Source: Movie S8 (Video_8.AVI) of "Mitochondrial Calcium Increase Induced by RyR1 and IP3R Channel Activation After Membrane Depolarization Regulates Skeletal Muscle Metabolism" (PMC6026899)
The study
The authors isolate adult skeletal muscle fibres from the flexor digitorum brevis (foot) muscle of C57BL6/J mice and study how depolarizing the fibre's plasma membrane affects mitochondrial calcium, mitochondrial membrane potential and oxygen use.

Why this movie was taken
It is the membrane-potential half of a pair; Movie S7 shows mitochondrial calcium. The muscle was electroporated in vivo one week earlier for the calcium sensor CEPIA3mt. The isolated fibre was loaded with 20 nM TMRE in non-quenching mode (brighter means a larger mitochondrial membrane potential), shown in orange-yellow pseudo-colour. Single panel: one confocal optical slice just below the fibre surface, one image per second for 300 s. The stimulus is apparently high-potassium medium (65 mM); its exact time here is not given, though related calcium recordings had a 50 s baseline. The methods add FCCP (uncoupler) or oligomycin at the end of TMRE experiments; whether this clip includes that is not stated. Contraction was blocked with BTS. No scale given.

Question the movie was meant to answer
Does the mitochondrial membrane potential near the fibre surface change after plasma membrane depolarization, and if so when and where?

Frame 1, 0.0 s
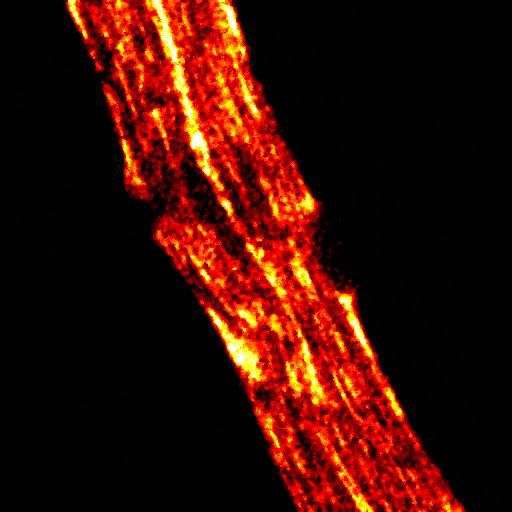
This is the outer layer of a living mouse foot-muscle fibre whose mitochondria are polarized and holding TMRE before any evident challenge. In such fibres, respiratory-chain proton pumping makes the mitochondrial matrix negative, and ATP synthase uses that gradient to make ATP. TMRE, a cation, accumulates in two steps, first into the negative cytosol and then into the more negative matrix, so its signal depends on both membranes.

High potassium should depolarize the sarcolemma and T-tubules, and the voltage sensor Cav1.1 then opens RyR1 to release calcium from the sarcoplasmic reticulum. Mitochondria taking up that calcium could lose potential as positive charge enters, or sustain it as calcium stimulates dehydrogenases. Sarcolemmal depolarization alone could also lower TMRE by letting dye leave the cytosol. BTS blocks myosin, so calcium can rise without much shortening.

At rest, TMRE marks long mitochondrial columns running along the fibre axis, a finer network between the myofibrils, and dense clusters at the fibre edge that are probably subsarcolemmal pools. The brightest clusters may simply pack more mitochondria into the optical slice rather than hold a higher potential. The stepped edges and dim band mid-fibre suggest a kink, old local damage or tissue leaving the focal plane; one frame cannot distinguish these.

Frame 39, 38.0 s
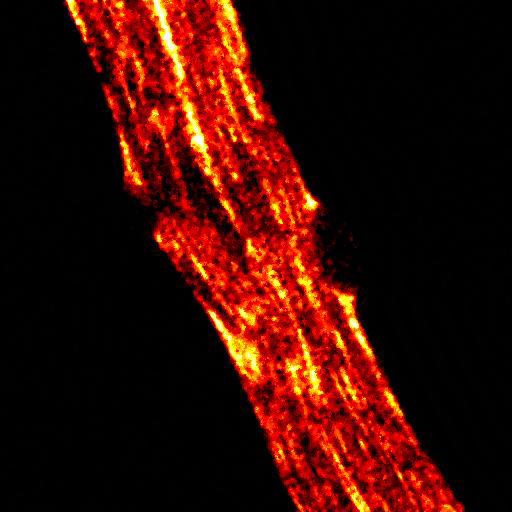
The mitochondria hold a steady potential through these 38 s, with no sign yet of a response to sarcolemmal depolarization. The long columns, the network between myofibrils and the edge clusters all keep their TMRE, and small differences in the finer strands come and go like noise or slight focal shifts. Proton pumping is probably matching ATP synthase use and leak, while the sarcolemma keeps the cytosol negative enough to retain dye. This fits a pre-stimulus baseline, though the solution change itself cannot be seen.

No cluster blinks out and recovers, so imaging is not visibly triggering local depolarizations at this sampling. The dim mid-fibre band and stepped edges also stay put, which argues against a travelling contraction or spreading injury and favours a fixed kink or old local damage. The bright central column crosses the band still polarized, so potential is not lost across the whole fibre width there.

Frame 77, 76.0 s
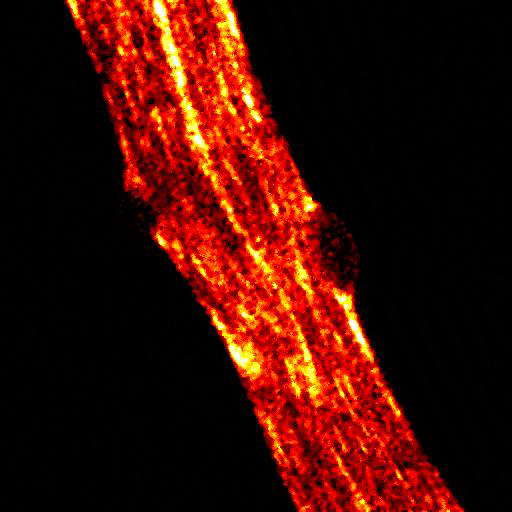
The mitochondria probably begin to lose potential from about 44 s, because TMRE shifts out of them into the cytosol while the fibre as a whole keeps its dye. The fibre's mean signal is slightly higher than at rest and the columns dip by only a few per cent, but the mitochondria-poor spaces between them gain about a third. The column-to-gap ratio falls from roughly 3.5 to 2.5.

The same dye fills the dim mid-fibre band. A weakly labelled dome in one notch rises several-fold and gains a visible rim, and a fainter pocket appears in the notch opposite. Repolarization would load the columns rather than these spaces. In the paired calcium movie (S7) of what is evidently the same fibre, the band and dome stay nearly empty of CEPIA3mt and the columns keep most of their contrast, so slow focal drift is unlikely too.

CEPIA3mt in that movie starts to climb at about 40 s. If the two recordings run together, mitochondrial calcium entry and the dye shift begin at nearly the same time, which would fit high potassium arriving around then. Sarcolemmal depolarization alone should lower cytosolic TMRE, not raise it. The dome could be a peripheral nucleus, mitochondria-poor cytoplasm or a bleb.

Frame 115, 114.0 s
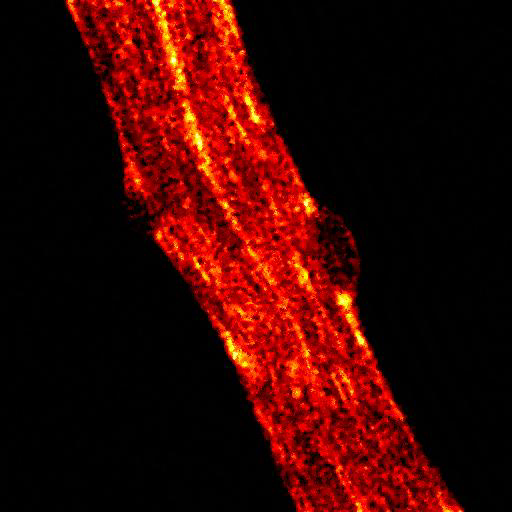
The fibre now starts to lose TMRE as a whole, from about 87 s, after the earlier shift of dye into the cytosol. The columns turn down first, from about 75 s, and have lost about a quarter of their signal by 114 s, while the spaces between them lose only about a tenth. The dense lower-edge cluster fades by a third. Loss on both sides of the mid-fibre band, without a travelling front, suggests a fibre-wide change rather than spreading local injury.

The order suggests two processes. Mitochondria first release dye as their potential falls, probably because calcium entry and ATP demand draw on the proton gradient; dye then leaves the fibre because a depolarized sarcolemma no longer holds it. Sarcolemmal exit alone would lower columns and gaps in proportion, so the further fall in their ratio, to about 2.1, supports a mitochondrial component. In the paired calcium movie the columns keep their contrast and CEPIA3mt is still climbing, which counts against focal drift. The remaining TMRE pattern argues against complete uncoupling.

The mitochondria-poor dome brightens until about 85 to 95 s and is still brighter than at 76 s, with a fixed outline, as expected of a space filled by released dye and not of a bleb still growing.

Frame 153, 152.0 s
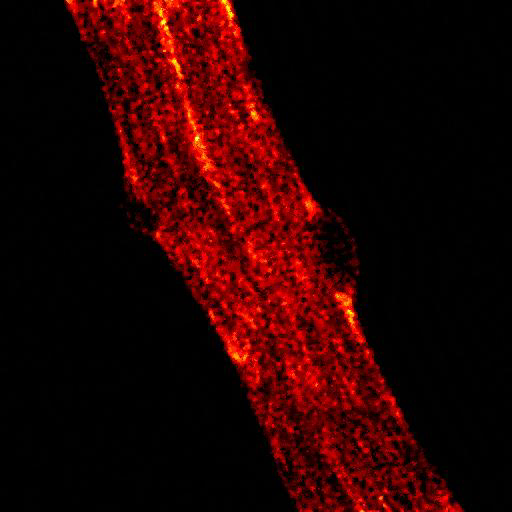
The mitochondria keep losing TMRE, now in step with the cytosol around them. Columns, finer network and mitochondria-poor spaces each lose about 30% over these 38 s, with no abrupt step or travelling front, so their ratio stays near 2.1. The dome, which had filled with dye, now dims as well.

This shared, proportional fading is what slow exit across a depolarized sarcolemma predicts: a less negative cytosol loses dye to the bath and draws it from every matrix, even at constant mitochondrial potential. The mitochondria therefore seem to have settled at a lower potential and not to be depolarizing much further, although TMRE alone cannot exclude a small additional fall. The earlier shift from columns to cytosol remains the better sign of mitochondrial depolarization.

The steady early signal argues against bleaching as the main cause, and the stable fibre outline against contraction. Below the mid-fibre band the columns nearly merge into the network because their contrast over the cytosol has fallen; the upper central column and the edge cluster beside the dome stay distinct, probably because mitochondria are densest there. The retained pattern still argues against full uncoupling.

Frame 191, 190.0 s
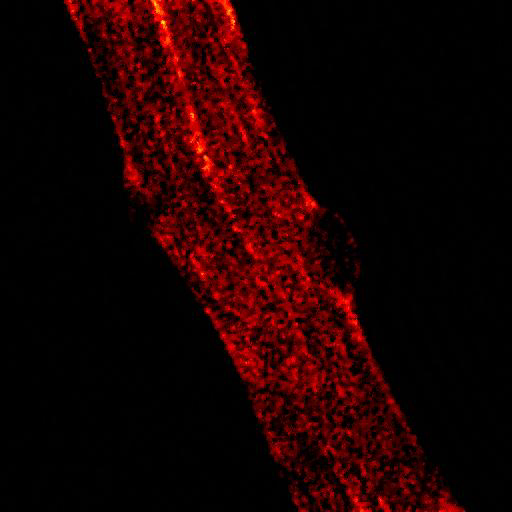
The mitochondria lose about another 30% of their TMRE with no sign of recovery, yet still hold dye in their normal arrangement. The fine network thins into dim strands and the dense cluster below the dome fades, while the upper central column remains the strongest site. The loss is fibre-wide and nearly exponential, close to 1% per second, without a front or the abrupt collapse expected from full FCCP uncoupling.

If 65 mM potassium is present, the sarcolemma should settle near −20 mV. From a typical resting potential, that could eventually cut cytosolic TMRE, and matrix TMRE with it, roughly tenfold at constant mitochondrial potential. Slow exit of dye across the fibre's surface therefore probably explains most of this decline.

The mitochondria also show no clear repolarization: columns stay only about twice as strong as the spaces between them, far below the resting contrast. In the paired calcium movie CEPIA3mt stays near its plateau, so a sustained calcium load and a sustained, modest fall in mitochondrial potential would fit together. Column segments re-emerge slightly below the mid-fibre band, probably because cytosolic dye drains a little faster than matrix dye.

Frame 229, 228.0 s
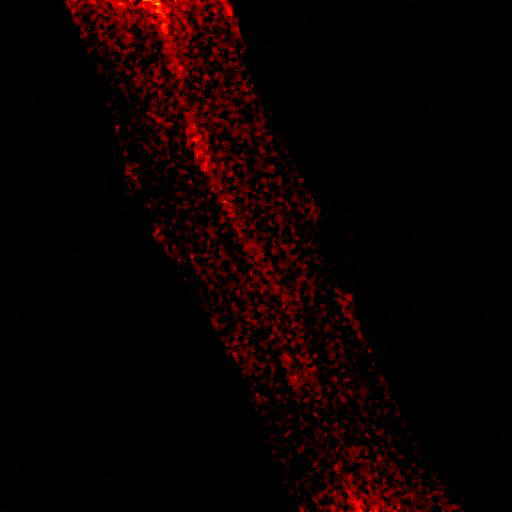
The mitochondria switch from slow TMRE loss to collapse. The slow decline continues at its earlier fractional rate to about 222 s and pauses to 225 s; from 226 s the fibre then loses about a third of its remaining signal in three seconds. The edges go first: mitochondria along both sides reach half their loss near 226.5 s, while those along the fibre's centre are only beginning to fall at 228 s. The middle of the visible length also drops before its two ends.

Slow dye exit across a depolarized sarcolemma does not predict such a step. FCCP, which carries protons through the inner membrane, is a plausible cause, and its arrival from the bath would explain why exposed edges depolarize before the centre. In other FDB fibres, locally applied FCCP cuts mitochondrial TMRE quickly [PMC4178183]. CEPIA3mt in the paired calcium movie starts falling at the same second, also from the edges inward, as expected if mitochondria lose both their gradient and their calcium; matrix acidification could add to it.

The central column looks broader for a moment, probably because released dye spreads around it. CEPIA3mt columns keep their place and contrast, so movement or refocusing is a poor explanation. The subsarcolemmal pools and the dome fade most because they lie on the exposed side.

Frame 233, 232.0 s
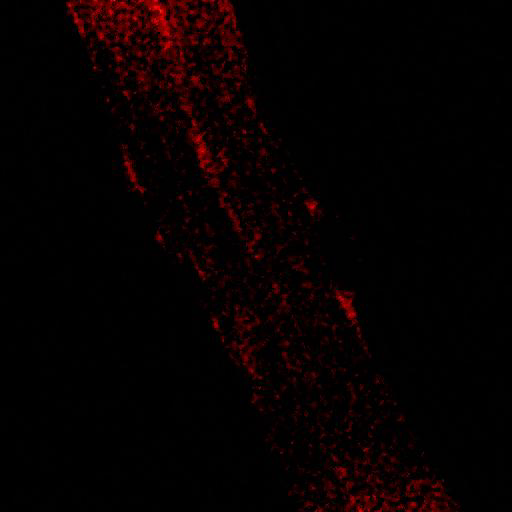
The mitochondria of the fibre's centre now follow the edges, and the fibre loses nearly half of its remaining TMRE within these 4 s. The network along the middle fades and the central column drops by a third to a half and breaks up, completing an inward progression that began at the exposed edges. Both visible ends of the fibre lag by several seconds. If FCCP is entering from the bath, protons re-entering the matrix would collapse the gradient and release TMRE into the cytosol within seconds.

No lasting diffuse cytosolic rise is visible. Dye leaving the small matrix volume would be diluted into the much larger cytosol and could fall below display; in other cells TMRM takes minutes to leave after full mitochondrial depolarization [PMC4942067], so dilution is likelier than escape to the bath in so short a time.

The loss is uneven. The small subsarcolemmal clusters beside the dome and on the opposite edge stop fading and stand out as compact sites while the network around them empties. They may keep some potential, take up dye released by their neighbours, or hold bound dye, so uncoupling is not yet shown to be complete.

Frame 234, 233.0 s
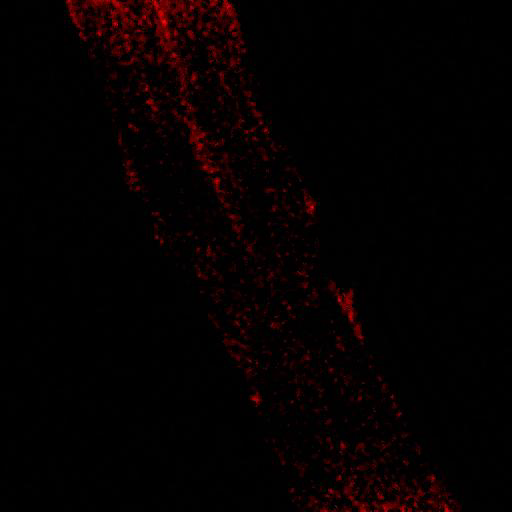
The mitochondria keep losing TMRE within this one second, by nearly a fifth across the fibre. The network between the myofibrils thins further on either side of the upper central column, and the fibre's upper end, which had lagged, now falls too. The dense cluster below the dome holds its dye, while the pool on the opposite edge dims and looks grainier. Continued loss over seconds fits a collapsing proton gradient, probably from FCCP if it was added, and is too fast for slow exit of dye across the sarcolemma.

The central column shares in the fall, losing about a quarter to a third of its signal along its upper stretch and dense segment, so it is not a protected site: the change that began at the edges has reached it. Grain-by-grain differences in its continuity are no larger than noise at this low signal. The fading of whole regions is therefore better evidence for depolarization than any one column's shape, and the fixed positions of the main clusters argue against the fibre sliding or contracting.

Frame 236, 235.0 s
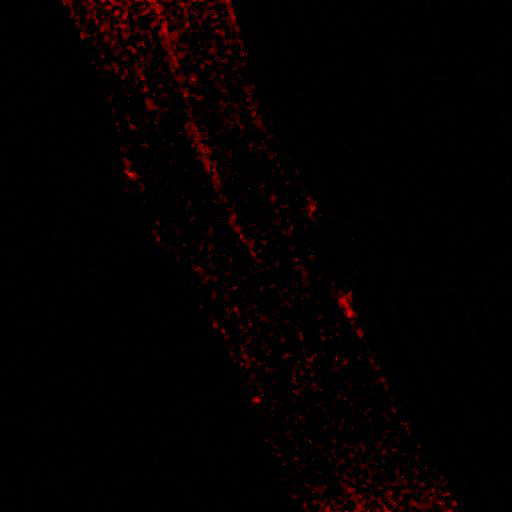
The mitochondria go on losing TMRE over these two seconds, but only modestly. The network beside the upper central column thins further, and the once nearly confluent mitochondria at the fibre's upper end now resolve into separate grains as the dimmer signal between them drops out. The upper central column and the dense cluster below the dome still hold dye. This suggests the gradient is running down or dye is still leaving the matrix, rather than every mitochondrion being empty.

The lower part of the column nearly vanishes at 234 s and returns as a thin, continuous strand at 235 s. So fast a reversal supports focal or compression flicker over repeated depolarization and recovery.

The direction of change also bears on which drug might be present. Oligomycin normally raises or preserves potential by blocking proton flow through ATP synthase, and would lower it only if the enzyme were running in reverse. FCCP therefore remains the likelier cause, though its addition is unconfirmed.

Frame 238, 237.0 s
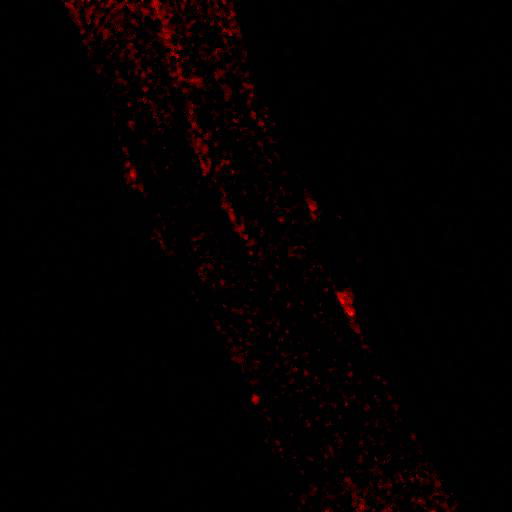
The mitochondria at the two visible ends of the fibre, which had kept more TMRE than the middle, now lose some of theirs. The upper end stays densely labelled until 236 s and then opens into separate grains a second later, while the lower end thins over both seconds. The ends are probably catching up with the middle as the proton gradient runs down, as uneven arrival of FCCP, if added, could produce.

The subsarcolemmal clusters do not follow. The one below the dome brightens by roughly 40%, and those above the dome and on the opposite edge gain a little. Mitochondria there may still be partly polarized and take up dye released nearby; in other FDB fibres, mitochondria next to an FCCP-treated zone gained TMRE in this way [PMC4178183]. Uncoupling across the whole fibre is therefore not yet shown. Such small, weak sites need to stay bright before the gain counts as real.

The central column keeps most of its signal but breaks at a different point, which fits the flicker noted earlier.

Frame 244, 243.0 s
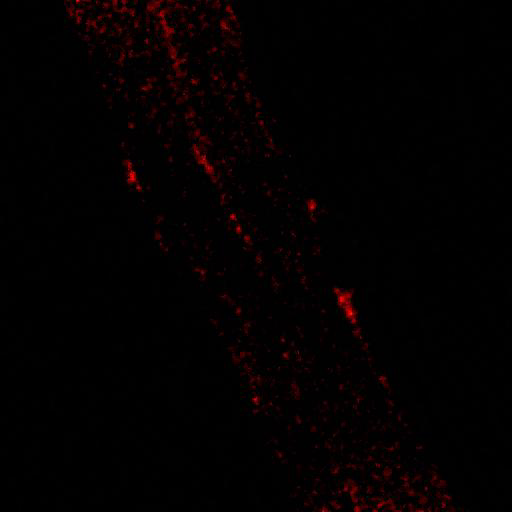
The mitochondria keep losing TMRE, but more slowly than in the abrupt fall that began at about 226 s. The upper central column and the fibre's upper end are dimmer overall than six seconds ago, and the lower part of the column is reduced to separate beads. Flicker in individual grains makes that final break-up uncertain. If FCCP was added, this slower tail probably reflects dye still leaving the matrix, with the densest pools dropping out of sight last.

The subsarcolemmal clusters on both edges persist, and the one below the dome stays brighter than at 235 s, so either some potential remains there or residual dye is held by densely packed membranes. The two clusters flanking the now-dark dome would fit mitochondria packed at the poles of a peripheral nucleus, although a mitochondria-poor bleb would look similar.

The fibre's lower end thins near 240 s and refills by 243 s, but only to the level it had at 237 s. Its larger fall before that has lasted, so the lower end has indeed been catching up with the middle.

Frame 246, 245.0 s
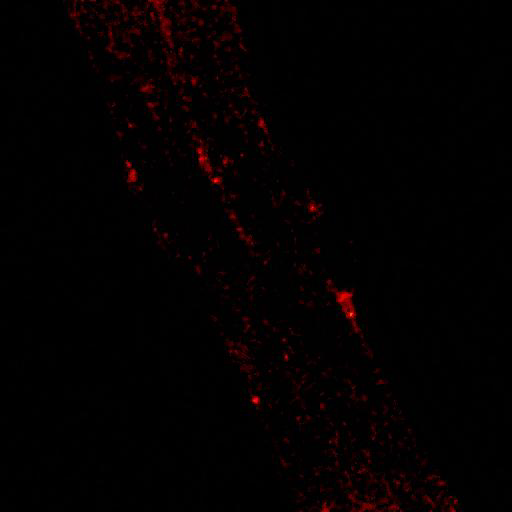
The mitochondria between the myofibrils reach a low, nearly level TMRE signal, with no secure loss over these two seconds across the fibre. The network at the upper end is slightly thinner at 245 s, but it was fuller only a second earlier, and the lower end varies as much. If FCCP is present, most dye has probably already left mitochondria whose gradient has largely collapsed.

The subsarcolemmal cluster below the dome is somewhat brighter, and the one on the opposite edge holds its signal. The small cluster above the dome almost vanishes at 244 s and is back a second later, which fits noise or compression flicker better than rapid depolarization and recovery. The lower part of the central column also rejoins into a short chain, so its beading at 243 s was not lasting loss. The dense pools therefore still hold dye, by residual potential or membrane binding, which TMRE alone cannot separate.

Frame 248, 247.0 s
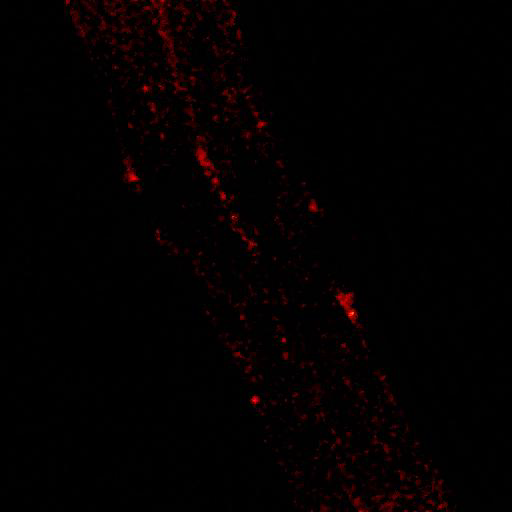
The mitochondria show no clear further change in TMRE over these two seconds and remain at a low, level signal after the abrupt loss. The central column breaks at 246 s and is more continuous again at 247 s, and the fibre's upper end refills with fine grains, both within the noise of such weak signal.

The subsarcolemmal cluster below the dome keeps its dense core but its thin strand trailing along the fibre edge weakens, most at 246 s. That could be sparse edge mitochondria near the limit of detection, and it is too brief to count as loss.

If FCCP is present, most of the potential-dependent dye has probably already left. What persists in the densest pools is either bound dye or incomplete depolarization, and these two seconds give no sign of fibre-wide repolarization.

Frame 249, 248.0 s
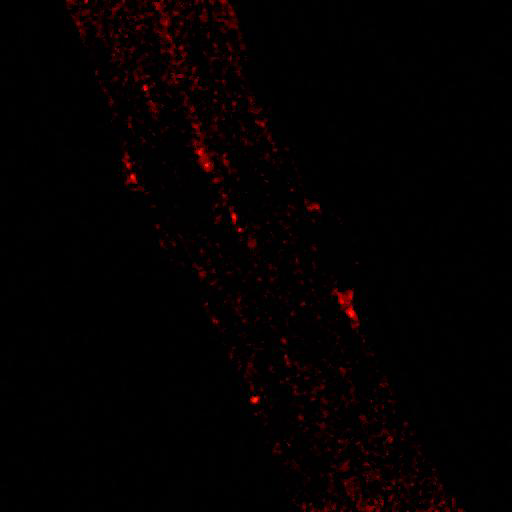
The mitochondria show no secure net change in TMRE over this second, so the low level after the abrupt loss continues; a slight gain in the central column and network is about the size of the noise. The upper part of the column reconnects to its dense segment while the lower chain breaks into separate beads. Mitochondria in one column are unlikely to repolarize and depolarize side by side within a second, so this is better read as noise or compression flicker.

The subsarcolemmal clusters beside the dome and on the opposite edge all persist. The one below the dome extends a short way along the fibre edge again, so its strand had not emptied of dye. These pools are no longer fading: the cluster below the dome is clearly brighter than in the seconds just after the collapse, at 233 to 235 s.

If FCCP is present, that could mean a residual potential that lets the pools take up released dye, added to any bound dye. It is not evidence of recovery across the fibre.

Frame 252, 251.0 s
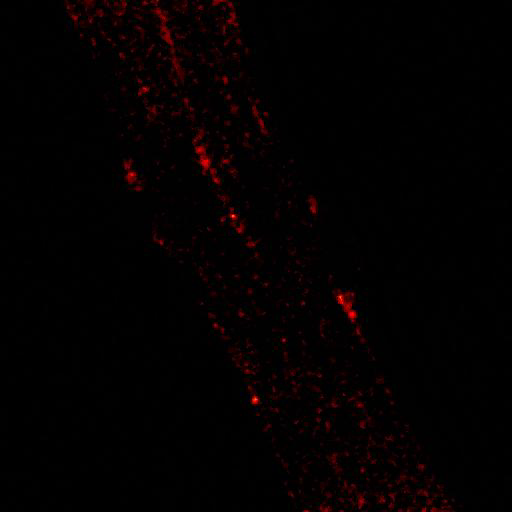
The mitochondria stay at a low TMRE level, with at most a slight change over these three seconds. The network at the fibre's upper end holds through 249 s and then thins into separate grains by 251 s, and the lower end also looks sparser. Both ends have thinned and refilled before, so this is not yet a secure step down.

The dense segment of the central column is continuous at 249 s and grainier by 251 s, but it keeps its signal and its place, as do the subsarcolemmal clusters beside the dome and on the opposite edge. Those fixed positions argue against the fibre sliding or contracting. If FCCP is present, protons leaking back through the inner membrane would keep respiration from rebuilding the gradient, which would fit the lack of fibre-wide recovery. The clusters' remaining signal could still be bound dye or a small residual potential.

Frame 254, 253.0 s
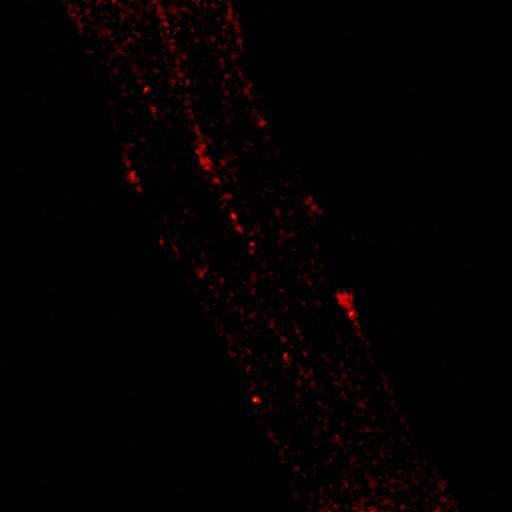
The mitochondria remain on the low TMRE plateau, with no secure loss or recovery over these two seconds. The network at the fibre's upper end fills in again at 252 s and stays fuller than at 251 s, so the thinning I noted there was not a further step of depolarization. The uppermost stretch of the central column does break into beads by 253 s, but its dense segment and the subsarcolemmal clusters below the dome and on the opposite edge persist.

One small pool on the lower fibre edge dims at 252 s and is bright again a second later. Single mitochondria can briefly depolarize and recover in other preparations, but grains across the fibre change just as fast here, so focal or compression flicker is likelier.

If FCCP is present, the persistent clusters probably reflect dense membranes holding bound dye, or a small residual potential.

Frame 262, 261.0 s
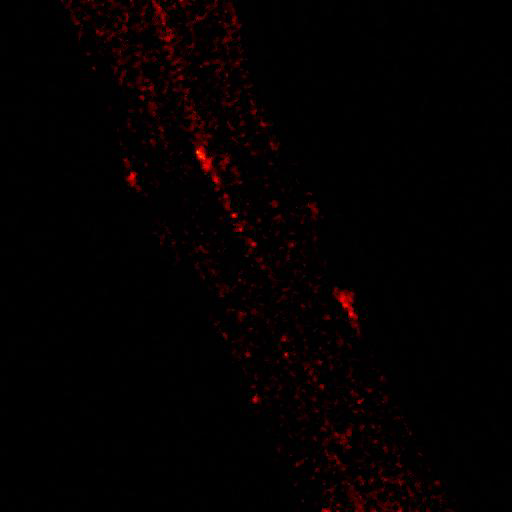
The mitochondria regain a little TMRE before losing it again at the edges. The fibre's signal climbs by about a fifth from 253 s to 259 s, in the network at both visible ends, along its middle and in the central column together. It is still under a tenth of its resting value. A rise shared by all regions is larger than the flicker seen before. If FCCP is present, it could reflect slight repolarization as the drug redistributes; in other FDB fibres TMRE recovers partly once FCCP is removed [PMC4178183].

From 260 s mitochondria near both fibre edges begin to fade again, while those along the centre still hold their gain at 261 s. That is why the upper end and central column look full as the outer and lower network thins. The column's dense segment, its chain of beads and the clusters below the dome and on the opposite edge keep their places, which argues against movement.

The paired calcium movie shows no matching gain in CEPIA3mt, so renewed calcium uptake is not evident. The residue in dense pools could still include membrane-bound TMRE, lipofuscin autofluorescence or CEPIA3mt bleed-through.

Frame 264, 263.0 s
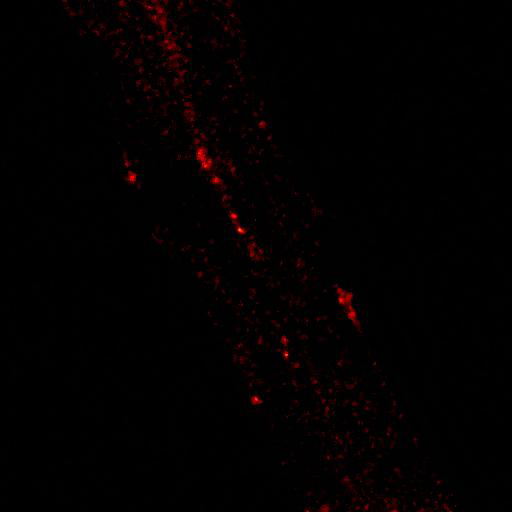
The mitochondria undergo a second rapid loss of TMRE, by nearly a third across the fibre in these two seconds. Like the first collapse it moves inward: the network near both edges has already emptied, while the central column and the network beside it keep more signal and are only now dimming. Both visible ends fall together.

The paired calcium movie shows a matching second drop in CEPIA3mt starting near 260 s, again with the edges ahead of the centre. A shared inward step in both sensors suggests something new reaching the fibre from the bath, perhaps another solution change or more uncoupler, although none is marked. If FCCP is present, this would remove the small potential that had remained or returned.

The dense pools lose less. The cluster below the dome and the column's dense segment dim but stay clear, and beads in the lower chain and the small pool on the lower edge still show by 263 s. These pools may hold bound dye, autofluorescence or simply more mitochondria in the slice. Their fixed positions, and the unchanged CEPIA3mt pattern, argue against a focal shift.

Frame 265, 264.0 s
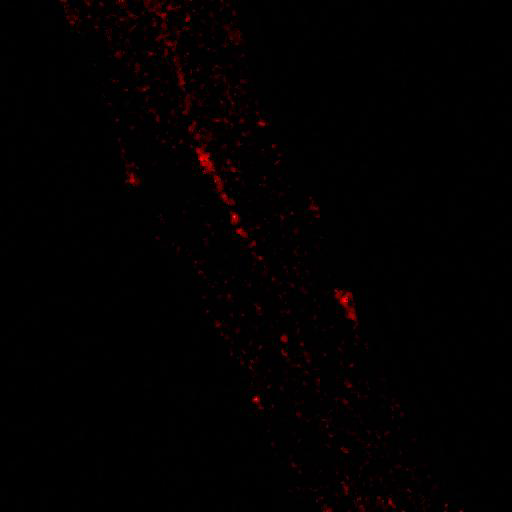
The mitochondria continue the second loss of TMRE, which now reaches the centre of the fibre. The fibre's mean signal drops by more than a tenth in this second, the upper stretch of the central column loses over a third, and the network at both visible ends keeps thinning. The inward order, edges before centre, still fits something arriving from the bath better than local failure of one group of mitochondria.

The column still runs from its upper stretch through the dense segment into the lower chain, and the cluster below the dome keeps its dense core while its trailing strand fades. The small cluster above the dome becomes clearer after almost vanishing a second ago, which is noise or compression flicker at such low signal and not local repolarization. The column and clusters keep their places, so the fibre has not visibly slid or contracted. If FCCP is present, the remaining signal is best explained by a collapsed gradient with some bound dye, a small residual potential or autofluorescence in the densest pools.

